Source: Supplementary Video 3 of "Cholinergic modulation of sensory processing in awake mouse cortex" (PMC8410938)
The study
The authors image membrane voltage through the thinned skull of awake, head-fixed mice, give brief touch stimuli, and test how manipulating the cholinergic system affects cortical responses.

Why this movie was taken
It compares responses to one brief (2 ms) forepaw vibration in mice with a cortical cholinergic-fibre lesion (toxin mu p75-SAP injected in motor cortex 15 days earlier) and mice injected with control IgG-SAP. The voltage indicator VSFP Butterfly 1.2 is expressed only in layer 2/3 pyramidal neurons. Two maps of one hemisphere are stacked, one per group; they are unlabelled, and which is the lesion is not stated (the title lists lesion first). Maps are probably averages over quiet trials (6 mice per group). By the paper's figures, red is depolarised (to +0.5% ΔR/R) and blue hyperpolarised (to -0.5%). Dark blue outside the outline is masked background. The green square is probably bregma. Frames are 10 ms apart, from -100 to 600 ms; stimulus at 0 ms. Scale bar probably 1 mm, as in the figures.

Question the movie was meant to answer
Where and when does cortical voltage change after forepaw stimulation, and do the two groups differ?

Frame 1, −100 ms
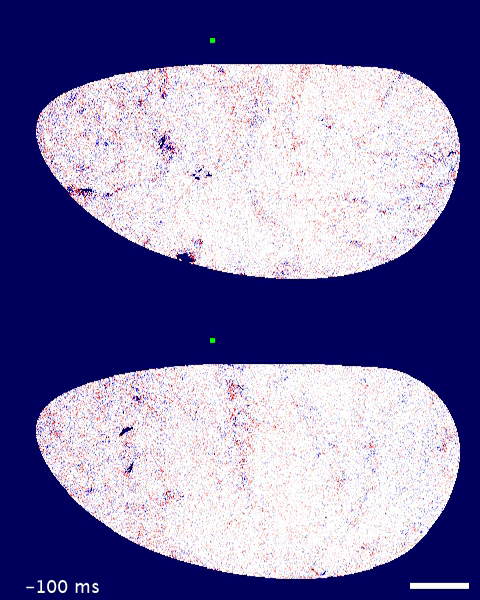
The system is the mouse touch circuit and the cholinergic input that tunes it. A forepaw tap normally sends spikes through brainstem and thalamus to the forelimb area of primary somatosensory cortex. Excitation there reaches layer 2/3 pyramidal cells, whose axons pass it on to motor cortex and other areas, while local inhibitory neurons limit its size and duration. Basal forebrain neurons release acetylcholine throughout cortex, acting through muscarinic and nicotinic receptors on both pyramidal cells and interneurons. The toxin enters fibres bearing the p75 receptor and should kill their parent cholinergic neurons, so the experiment asks what touch processing looks like when motor cortex loses much of that input.

VSFP Butterfly reports the summed membrane voltage of many layer 2/3 pyramidal cells, mostly subthreshold. At 100 ms before the tap, neither group shows a coherent depolarised or hyperpolarised area: the scattered pixels of both signs look like noise, denser frontally. Small dark patches in frontal cortex are probably vessels, poor signal or perhaps injection damage, not inhibited neurons. Because the signal is a relative change, a near-zero map means no synchronised deviation from baseline, not silent cells, and it cannot show whether resting voltage differs between groups.

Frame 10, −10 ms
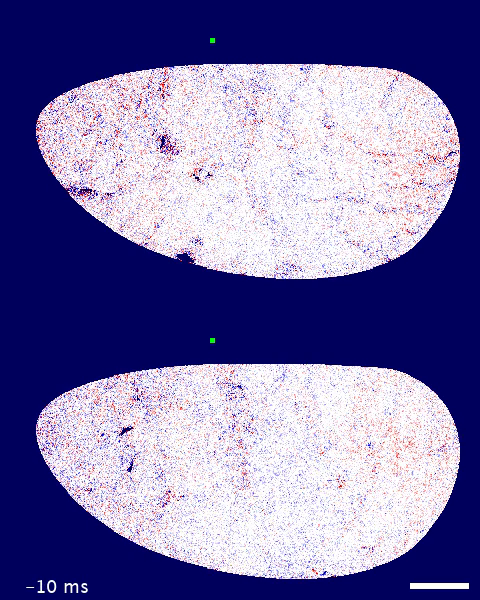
Both groups' cortices are still in their pre-stimulus state, with only weak ongoing fluctuation. The forelimb sensory and motor areas show no focal depolarisation, as expected with no tap yet. From about −40 ms, however, a faint regional bias builds: posterior cortex, probably including visual areas, drifts slightly depolarised, while central and lateral cortex drifts slightly hyperpolarised. By −10 ms each side is only about 0.02% from baseline, far below the ±0.5% limits, but the bias persists and strengthens through successive frames, so it is more than pixel flicker.

Because it precedes the stimulus, forepaw input cannot have caused it. Awake layer 2/3 neurons receive fluctuating, partly synchronised synaptic input, and averaging a limited number of trials could leave a random residue. But a similar posterior-positive, central-negative layout also precedes the stimulus in the paper's separate paw and whisker recordings, which random residue should not reproduce. A shared slow source is more likely, such as a common trend in network state or residual blood-volume signal, especially where the posterior signal follows vessel-like lines in one group. Both groups show it, so it gives no evidence of a lesion effect, and later posterior and central signals should be judged against this drift.

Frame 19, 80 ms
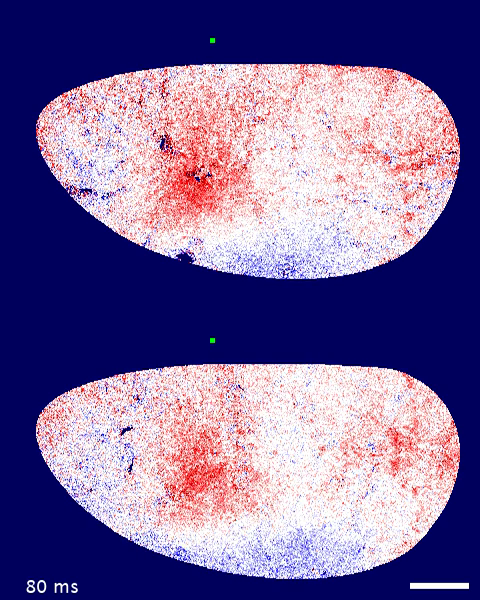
The tap has now driven the forelimb somatosensory area, and by 80 ms that response is already subsiding, to about 70% of its peak. In both groups, layer 2/3 cells show a faint depolarisation there by 20 ms, a strong focus by 40 ms, and a peak around 50-60 ms. The focus lies about 2.3 mm lateral and 0.3 mm anterior to bregma, where other work places mouse forelimb S1 (2.25 mm lateral, 0.25 mm anterior; PMC10097678). Thalamic input probably starts it and recurrent excitation amplifies it. Weaker depolarisation extends toward medial, probably motor, cortex, consistent with horizontal and long-range axons. Local inhibition and synaptic depression could then curtail it.

Lateral cortex behind the focus turns clearly hyperpolarised from about 60 ms, beyond the small pre-stimulus drift, and reaches −0.07% by 80 ms. It lies near the site that whisker stimulation excites in the paper's companion movie, so it probably includes barrel cortex, perhaps with secondary somatosensory cortex. Forepaw input may thus suppress a neighbouring body map, through lateral inhibition or withdrawn excitation. Frontal cortex begins to follow weakly. Posterior depolarisation rises to about 0.07-0.09%, well above the earlier drift, so some is probably evoked.

The upper group's focus peaks somewhat higher (about 0.26% against 0.22%), and the lower group's lateral hyperpolarisation is broader. With unlabelled averages and no variability shown, neither can be assigned to the lesion, but the rapid response survives in both.

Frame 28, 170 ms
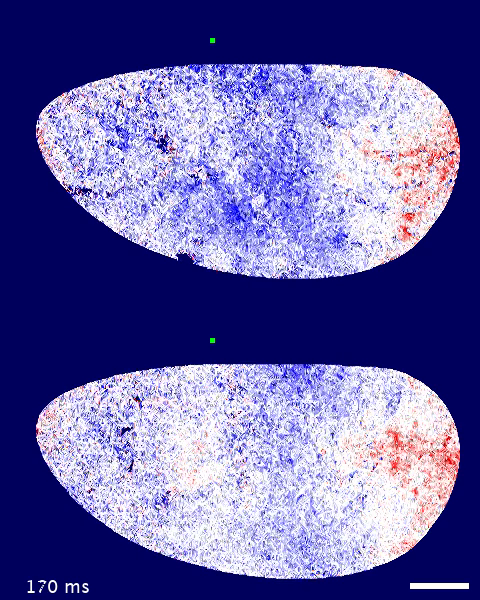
Layer 2/3 has moved from brief excitation into a broad, slower hyperpolarised phase. The forelimb focus collapses mostly by 100-110 ms. A second hyperpolarised patch appears behind it at about 100 ms and joins the lateral one by 120 ms. Frontal cortex turns negative over the same 100-120 ms, and medial cortex follows by 120-140 ms. The groups then part at the forelimb area itself: in the upper group it swings below baseline from about 130 ms and by 170 ms is about as negative as the cortex behind it (near −0.11%), whereas in the lower group it only returns to baseline.

Slow GABA-B inhibition or a pause in thalamic and recurrent excitation (disfacilitation) could produce this, limiting how long one tap drives cortex; voltage maps cannot separate them. Residual haemodynamic signal may add to the slower part.

Hyperpolarisation is now clearly deeper in the upper group, strongest just posterolateral to the forelimb focus (about −0.18% against −0.03% in the lower). Averaged over the hemisphere it also exceeds the paw response in the paper's companion paw-whisker movie, which the lower group resembles more closely. Cholinergic loss could alter it in either direction, but the maps are unlabelled. Posterior depolarisation dips from its 70-80 ms peak to about 0.05% at 120-130 ms, then rises again. The transient rise and dip follow the tap response, so part of it was probably evoked, on top of the slow drift.

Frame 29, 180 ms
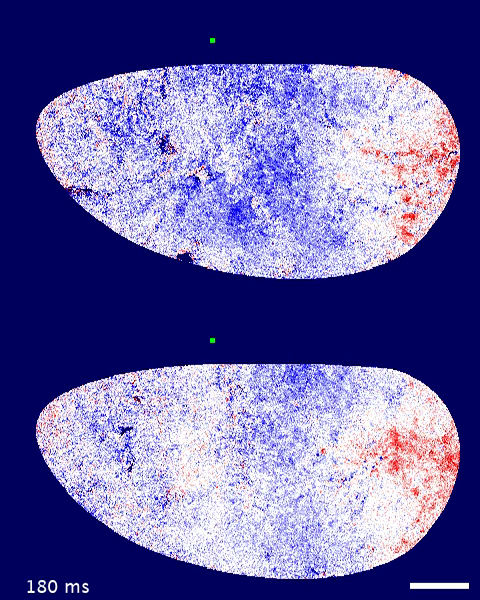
Layer 2/3 stays in the slow hyperpolarised phase, with no clear change over these 10 ms. In both groups the medial band and the cortex behind the forelimb area remain below baseline, deepest posterolateral to the former focus in the upper group. Frontal and lateral cortex may look slightly paler, but the finer pixel grain is probably video compression, so I would not call this recovery yet.

This stability contrasts with the forelimb depolarisation, which rose and collapsed within about 100 ms. It suits a process that decays slowly, such as GABA-B-activated potassium current or a sustained loss of thalamic and recurrent drive, better than a single fast GABA-A event, although prolonged interneuron firing could also sustain it. The forelimb area is still the least hyperpolarised part of central cortex in the lower group, perhaps because some excitation lingers there. The upper group's deeper hyperpolarisation and the posterior depolarisation both persist, without showing which group is lesioned.

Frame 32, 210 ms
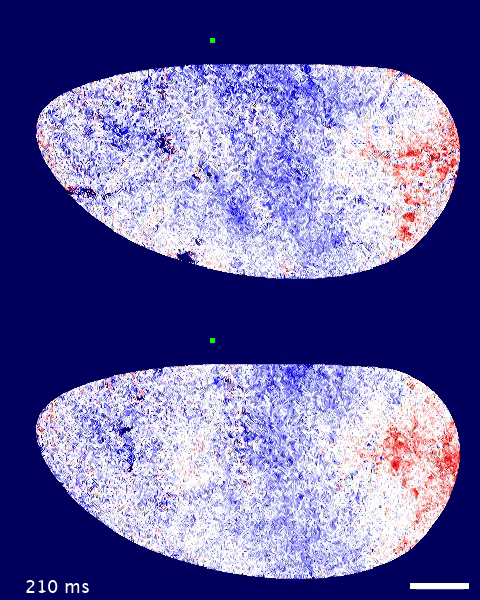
Lateral layer 2/3 in the upper group is starting to leave the slow hyperpolarised phase. From about 190 ms its lateral and anterolateral cortex drifts toward baseline, the forelimb focus follows (from −0.11% to −0.08%), and the deep patch posterolateral to the focus has lost about a quarter of its depth by 210 ms, though at −0.13% it is still clearly hyperpolarised. The trend runs through successive frames, so the lateral paling I hesitated over at 180 ms was probably early recovery.

The medial band and the cortex behind the forelimb area stay hyperpolarised in both groups. In the upper group, lateral cortex went negative first and now recovers first, which would fit suppression of similar duration starting at different times. The lower group argues against that as a general rule: its lateral cortex went negative at the same time but stays near −0.07%. GABA-B current decaying, or recurrent drive returning, could lift the upper group's lateral cortex; slow haemodynamic signal could help hold the medial band.

In the lower group only the anterolateral margin eases a little. Its forelimb area slips from baseline to weakly negative, and the band behind it deepens slightly, from −0.06% to about −0.07%. The two groups therefore look more alike than at 170 ms, so their difference in depth is partly transient. Posterior depolarisation persists in both.

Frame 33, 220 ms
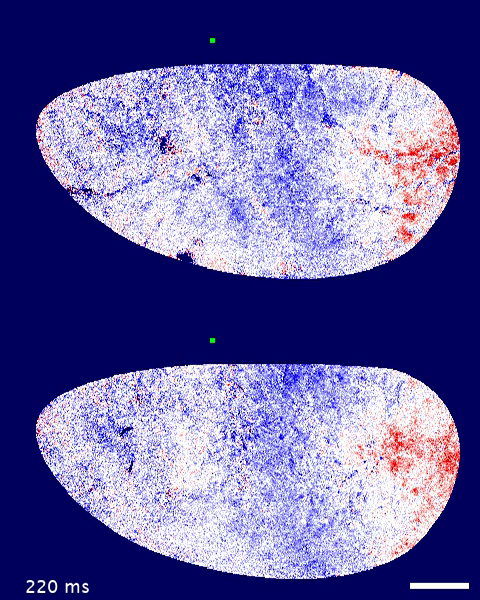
Layer 2/3 is still recovering unevenly. In the upper group the recovery continues over these 10 ms: the patch posterolateral to the forelimb focus eases from −0.13% to about −0.10%, though it remains as negative as the band behind the focus, while lateral and anterolateral cortex is within about 0.04% of baseline. The weakly positive pixels along the lateral margin are too sparse to call rebound excitation.

The medial band and the cortex behind the forelimb area remain hyperpolarised in both groups. In the upper group, inhibition or lost recurrent drive is thus probably ending region by region. In the lower group it is not ending: the band behind the forelimb area is slowly deepening (about −0.06% at 170 ms, −0.08% now). Its forelimb area holds just below baseline, with a few positive pixels, so the loss of residual depolarisation I noted has stopped or nearly stopped.

Posterior depolarisation persists in both groups. In the upper group it follows a sharper vessel-like line, which keeps a haemodynamic contribution plausible.

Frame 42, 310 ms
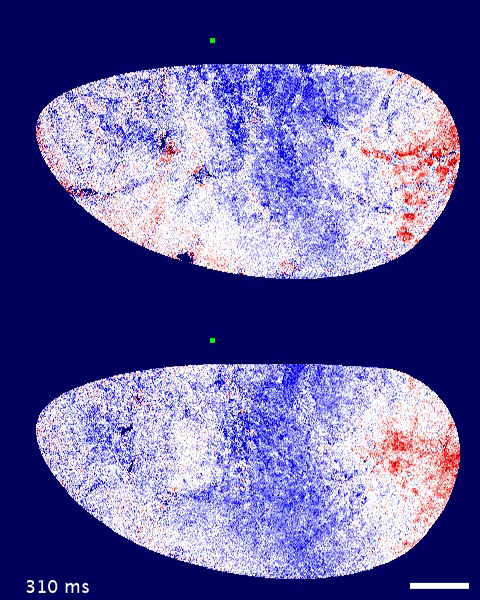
Layer 2/3 is diverging rather than simply recovering. In both groups the band from medial cortex through the area behind the forelimb focus becomes more hyperpolarised. The upper group's band behind the focus, flat from 140 to 230 ms, deepens slowly from about 240 ms to −0.15%; the lower group's, which has been deepening since about 140 ms, reaches −0.13%. GABA-B potentials in cortical neurons typically peak around 150-200 ms, so one decaying inhibitory event fits poorly. Prolonged loss of thalamic or recurrent drive, or renewed interneuron firing, is more plausible, and a slow haemodynamic residue could add to it.

The lateral parts of the two maps move in opposite directions. In the upper group, the posterolateral patch eases to −0.06%, and anterolateral cortex passes from just below baseline to weak depolarisation (about +0.02%), coherent across frames. This may be returning excitation or rebound, though oblique streaks hint at vessels. In the lower group, lateral cortex and the region posterolateral to the focus instead sink to about −0.11%, so its band now reaches further laterally. The forelimb area is similar in both, only weakly negative near −0.05%. The groups thus differ again laterally, but lesion identity remains unknown. Posterior depolarisation persists without further growth.

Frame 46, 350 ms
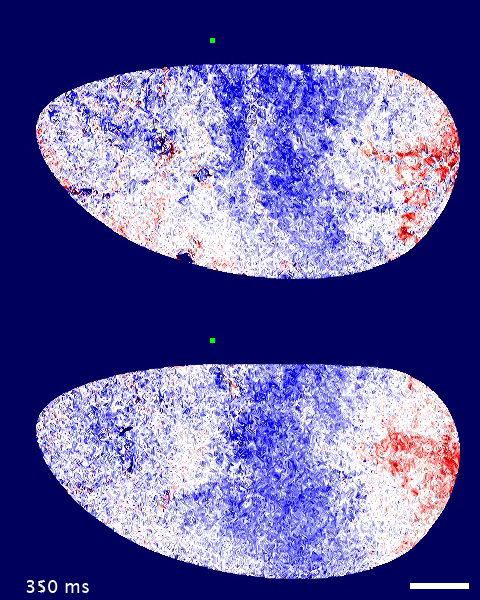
Layer 2/3 has slowed but not settled equally in the two groups. The lower group's band behind the forelimb focus is nearly level, close to −0.13%, while the upper group's keeps deepening, from about −0.15% to −0.18% over these 40 ms. The forelimb area stays weakly negative in both. The upper group's weak anterolateral depolarisation reaches its widest extent around 320-340 ms and is slightly smaller by 350 ms, a change close to the frame-to-frame noise, so I would not yet call it a decline.

A slow trend so long after the focal excitation ended suits a sustained shift in network drive better than one synaptic event. Stimulus-evoked blood-flow changes could add now but cannot explain the onset near 100 ms: with this indicator in awake mice the trial-averaged haemodynamic response to a whisker puff peaks only at about 1.2 s (PMC11209646). The central-negative, posterior-positive layout also resembles the pre-stimulus drift. If that drift simply continued at its earlier rate, it could supply more than half of the band's present depth and most of the posterior signal. The companion movie shows much the same late layout after whisker stimulation, whose early focus lies elsewhere, so it does not depend on which body part was touched. Without a no-stimulus average, the maps cannot separate these sources, and the lateral group difference remains unassigned.

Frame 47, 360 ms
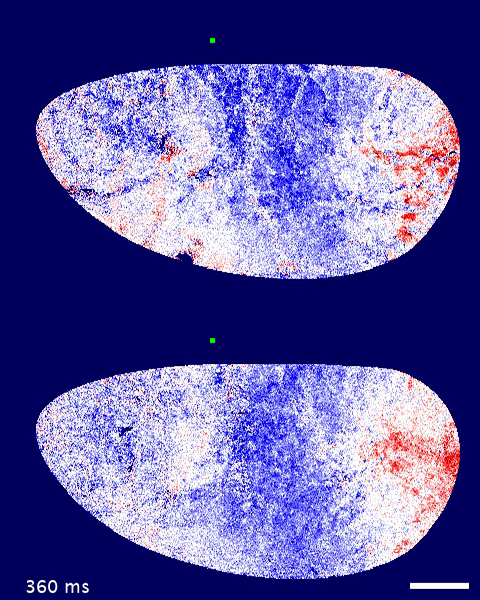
Layer 2/3 changes little over these 10 ms. In both groups the band from medial cortex through the area behind the forelimb focus stays hyperpolarised, the forelimb area stays weakly negative, and posterior cortex stays depolarised. The upper group's anterolateral depolarisation is still visible, but it now averages close to baseline and covers about half the area it did at 320-340 ms. Its fading is therefore real, which suggests a brief, weak episode rather than a lasting return of excitation.

That patch lies beside a thin, oblique negative line in frontolateral cortex that looks like a vessel. Layer 2/3 pyramidal cells are unlikely to hyperpolarise along so narrow a track, so vessel movement or blood-volume change probably contaminates the signal there. The broader positive area beside it could still be real depolarisation, but this weakens the case for rebound excitation. It also makes the lateral difference between groups a poor guide to any cholinergic effect.

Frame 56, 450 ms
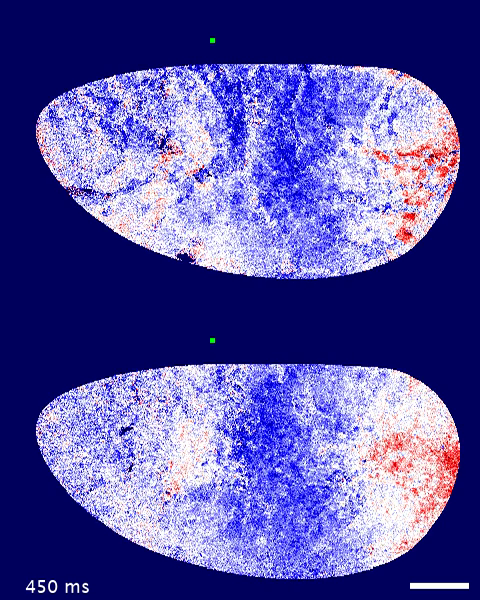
Layer 2/3 drifts steadily further into hyperpolarisation. Behind the forelimb area the band deepens from −0.18% to −0.22% in the upper group and from −0.13% to −0.16% in the lower. It also spreads: cortex more than 0.1% below baseline grows by roughly a third in each group. In the upper group, cortex just lateral to the forelimb focus slips to about −0.11%, and far lateral cortex, which had recovered to near baseline by about 220-310 ms, turns negative again from about 380-400 ms and reaches −0.10%. Its anterolateral depolarisation is essentially gone. In the lower group a patch just in front of and medial to the focus rises to baseline, while the focus itself stays near −0.05%.

There is no second burst of excitation, so this probably reflects declining network drive or slow ongoing fluctuation. A haemodynamic share is increasingly plausible at this delay: haemoglobin absorbs the indicator's two emission bands unequally (PMC11209646), so their ratio may not fully cancel blood-volume changes, and vessel-like lines persist in the upper map. The lateral difference between groups narrows, again arguing against reading it as a stable cholinergic effect. Posterior depolarisation persists, slightly weaker in both groups.

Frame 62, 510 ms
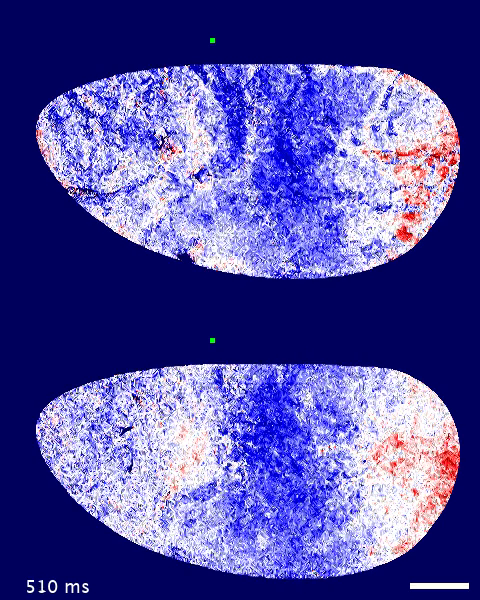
Layer 2/3 sinks further over these 60 ms rather than holding steady. The band behind the forelimb area deepens from −0.22% to −0.25% in the upper group and from −0.16% to −0.20% in the lower, and it widens laterally. The strongest change is in the upper group's lateral, anterolateral and frontal cortex, each falling by about 0.04-0.05%. Its anterolateral cortex, depolarised at 310-340 ms, is now clearly hyperpolarised at about −0.07%. The lower group's patch in front of the focus goes the other way and is now slightly positive.

Half a second after the tap, neither group shows a second excitatory wave or a return to baseline. A centre that stays in place while its edges broaden argues against a travelling wave and fits a slow, area-specific shift in network drive. It fits a haemodynamic residue equally well. Bleaching is a poor explanation: it is reported to be negligible for this indicator in widefield imaging (PMC11209646), and it would not readily produce opposite signs in central and posterior cortex.

Posterior depolarisation persists, a little below its earlier level in both groups. Both groups share the same central-negative, posterior-positive layout, so this late phase gives no clear evidence of a cholinergic effect.

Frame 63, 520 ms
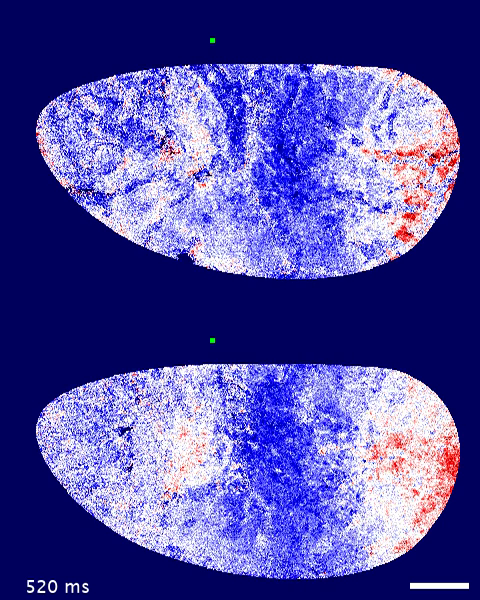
Layer 2/3 holds its late hyperpolarised state, with no clear change over these 10 ms. In both groups the band behind the forelimb area keeps its depth, near −0.25% in the upper and −0.20% in the lower, and posterior cortex stays depolarised. The lower group's patch in front of the focus remains slightly above baseline. In the upper group, anterolateral cortex stays hyperpolarised at about −0.07%, so the loss of its earlier depolarisation is real.

The upper group's frontolateral negative line is again thin and curved like a vessel, and the small dark frontal patches carry positive and negative pixels side by side. Such abrupt sign changes are unlikely to come from neighbouring pyramidal cells sharing synaptic input. Low signal or slight brain movement is more probable, so fine frontal differences between the groups say little about cholinergic loss.

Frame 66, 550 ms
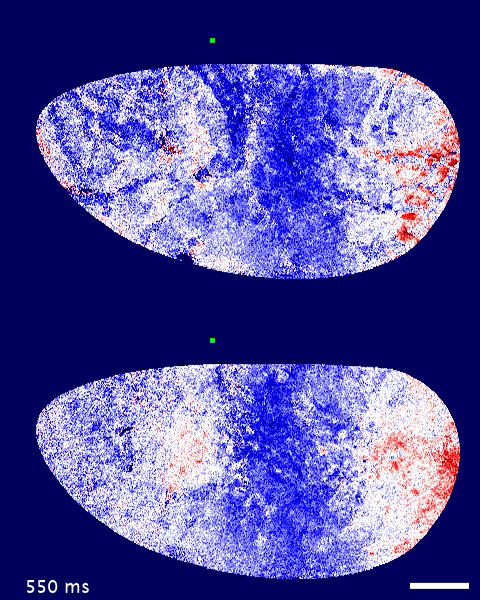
Layer 2/3 is still drifting deeper into its hyperpolarised state in the upper group. Over these 30 ms its band behind the forelimb area goes from about −0.25% to −0.265%, and its lateral cortex from −0.14% to −0.17%, continuing the trend of the previous 150 ms. The lower group's band stays close to −0.20%. Posterior depolarisation persists in both groups, and no new excitation appears.

Both groups also keep a spared island in front of the band. In the lower group it is the patch just in front of and medial to the forelimb focus, which has crept above baseline (about +0.015%). In the upper it is a narrower strip that is only less negative than its surroundings, about −0.04%. Both lie near the probable motor-sensory border, between published sites for forelimb sensory and forelimb motor cortex (PMC10097678). Earlier I treated this sparing mainly as a feature of the lower group, but the groups seem to differ more in its extent than in its presence. Drive may be better maintained there. However, the strip's sharp, curved medial edge in the upper group suggests a vessel, since overlapping axons and light scatter should blur voltage borders. None of this reveals which group lost cholinergic fibres.

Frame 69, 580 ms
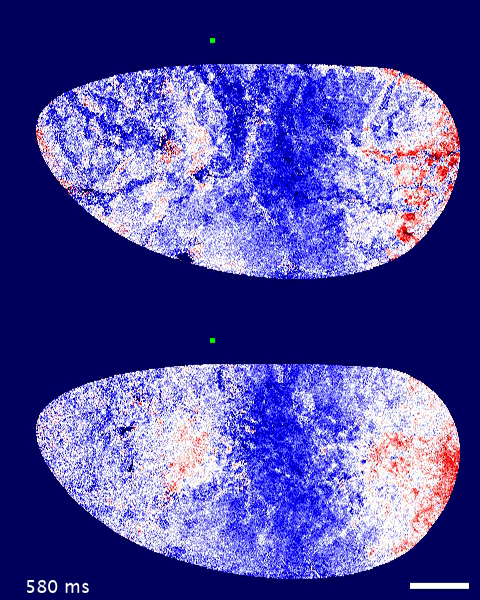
Layer 2/3 keeps sinking in the band behind the forelimb area, which deepens by a further 0.01-0.02% in both groups over these 30 ms. The one hint of easing is in the upper group, where lateral and anterolateral cortex lightens by about 0.01% from 550 to 580 ms. That is only about twice the frame-to-frame noise, so recovery of synaptic drive is possible but not established. The lower group shows no matching change: its lateral and anterolateral cortex becomes slightly more negative.

The spared island and the posterior depolarisation persist in both groups. Whole-cortex bleaching or a uniform change in arousal would not readily move neighbouring regions in different directions, so any easing is regional.

The upper group's frontolateral negative line stays dark while its flanks pale, as expected if it is a vessel rather than a strip of inhibited neurons. A change this small, in one group only, says nothing reliable about cholinergic loss.

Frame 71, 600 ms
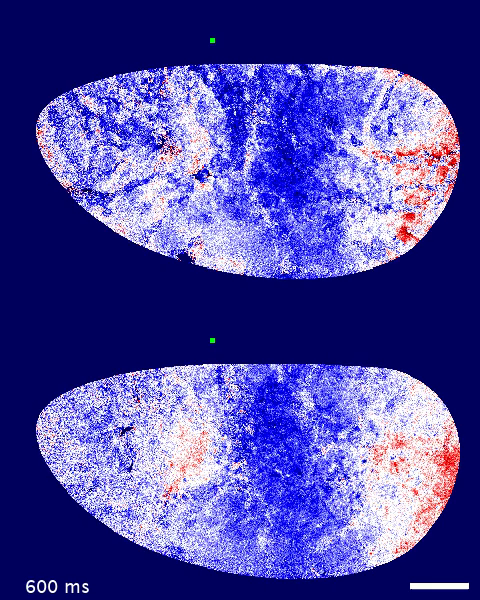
Layer 2/3 ends the recording still in its late hyperpolarised state, with no sign of recovery. The band behind the forelimb area reaches its deepest values in the last frames, about −0.28% in the upper group and −0.23% in the lower. Frontal cortex in both groups and the lower group's anterolateral cortex also become slightly more negative over these 20 ms, so the easing I raised for the upper group at 580 ms did not develop. The lower group's island in front of the focus is weakly positive (about +0.02%), and posterior depolarisation persists in both.

The movie therefore never shows how this phase ends, and a slow network shift, ongoing fluctuation and haemodynamic residue remain unseparated. The clearest tap response is the forelimb depolarisation peaking at 50-60 ms, followed by hyperpolarisation of surrounding cortex from about 60-100 ms. Both groups keep that sequence, so losing motor-cortical cholinergic fibres evidently does not abolish it. Whether the lesion changes its strength cannot be judged from unlabelled averages without variability.

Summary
A forepaw tap reaches forelimb somatosensory cortex through brainstem and thalamus. Layer 2/3 pyramidal cells relay the excitation, inhibitory neurons limit it, and acetylcholine tunes both. Before the tap, voltage is near baseline, apart from a faint posterior-positive, central-negative drift from about −40 ms. The forelimb area depolarises faintly by 20 ms, peaks around 50-60 ms with weaker spread toward motor cortex, and mostly collapses by 100-110 ms. Lateral cortex, probably including barrel cortex, turns hyperpolarised from about 60 ms, and a band behind the forelimb area from about 100 ms, with frontal and medial cortex following by 140 ms. In the upper group the forelimb area itself swings negative by 170 ms; in the lower it only returns to baseline. The upper group's lateral cortex then recovers until about 300 ms, while the lower group's keeps sinking. The band deepens slowly in both, pausing only in the lower group around 300-360 ms, spreads laterally after about 400 ms, and is deepest at 600 ms. Slow inhibition or lost thalamic and recurrent drive could explain the earlier suppression. Its late part probably also includes ongoing drift and haemodynamic signal.

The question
The movie answers where and when clearly for the early response: forelimb somatosensory depolarisation in both groups (20-100 ms, peak 50-60 ms), then hyperpolarisation lateral to it and behind it (60-180 ms). It answers the late part only partly, because the 350-600 ms pattern resembles the pre-stimulus drift and also appears after whisker stimulation in the companion movie.

It does not settle whether the lesion changes the response. The upper group's early focus is slightly stronger (about 0.26% against 0.22%). The clearest difference is its deeper hyperpolarisation at 130-200 ms (at 160-190 ms, hemisphere average about −0.07% against −0.04%); lateral cortex differs again at 310-350 ms, less so by 450 ms. In the companion paw-whisker movie the upper map is evidently the first-named condition, so the upper map here may be the lesion group, but nothing in this movie confirms it. With unlabelled maps and no variability, I cannot assign these differences to cholinergic loss. The response evidently survives the lesion.

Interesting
1. An island in front of and medial to the forelimb focus escapes the late hyperpolarisation. In the lower group it rises slowly from −0.03% near 300 ms to about +0.02% at 600 ms; in the upper it is only less negative than its surroundings. Sustained sensorimotor drive could maintain it. Confidence is moderate that the sparing is real, low about its cause. Forelimb mapping with layer 2/3 recordings there and in the band would test it.

2. Hyperpolarisation deepens long after the focal excitation ends, mainly behind the forelimb area. The drift measured before the tap, if it simply continued, could supply more than half of the final depth, so withdrawn network drive may explain only the rest. Confidence is high for the pattern, low for the mechanism. Whole-cell recordings would separate increased inhibitory conductance from lost excitation; no-stimulus averages and a voltage-insensitive indicator would test for drift and haemodynamics.

3. Posterior cortex depolarises weakly before the tap, peaks at 70-80 ms, dips by 120-130 ms as the forelimb response ends, then rises again and stays positive. An evoked component riding on a slow regional trend, perhaps linked to arousal, could do this. Confidence is low, because vessel-like lines run through the upper group's signal. Randomised blank trials with pupil and whisker tracking, plus blood-volume imaging, would test it.

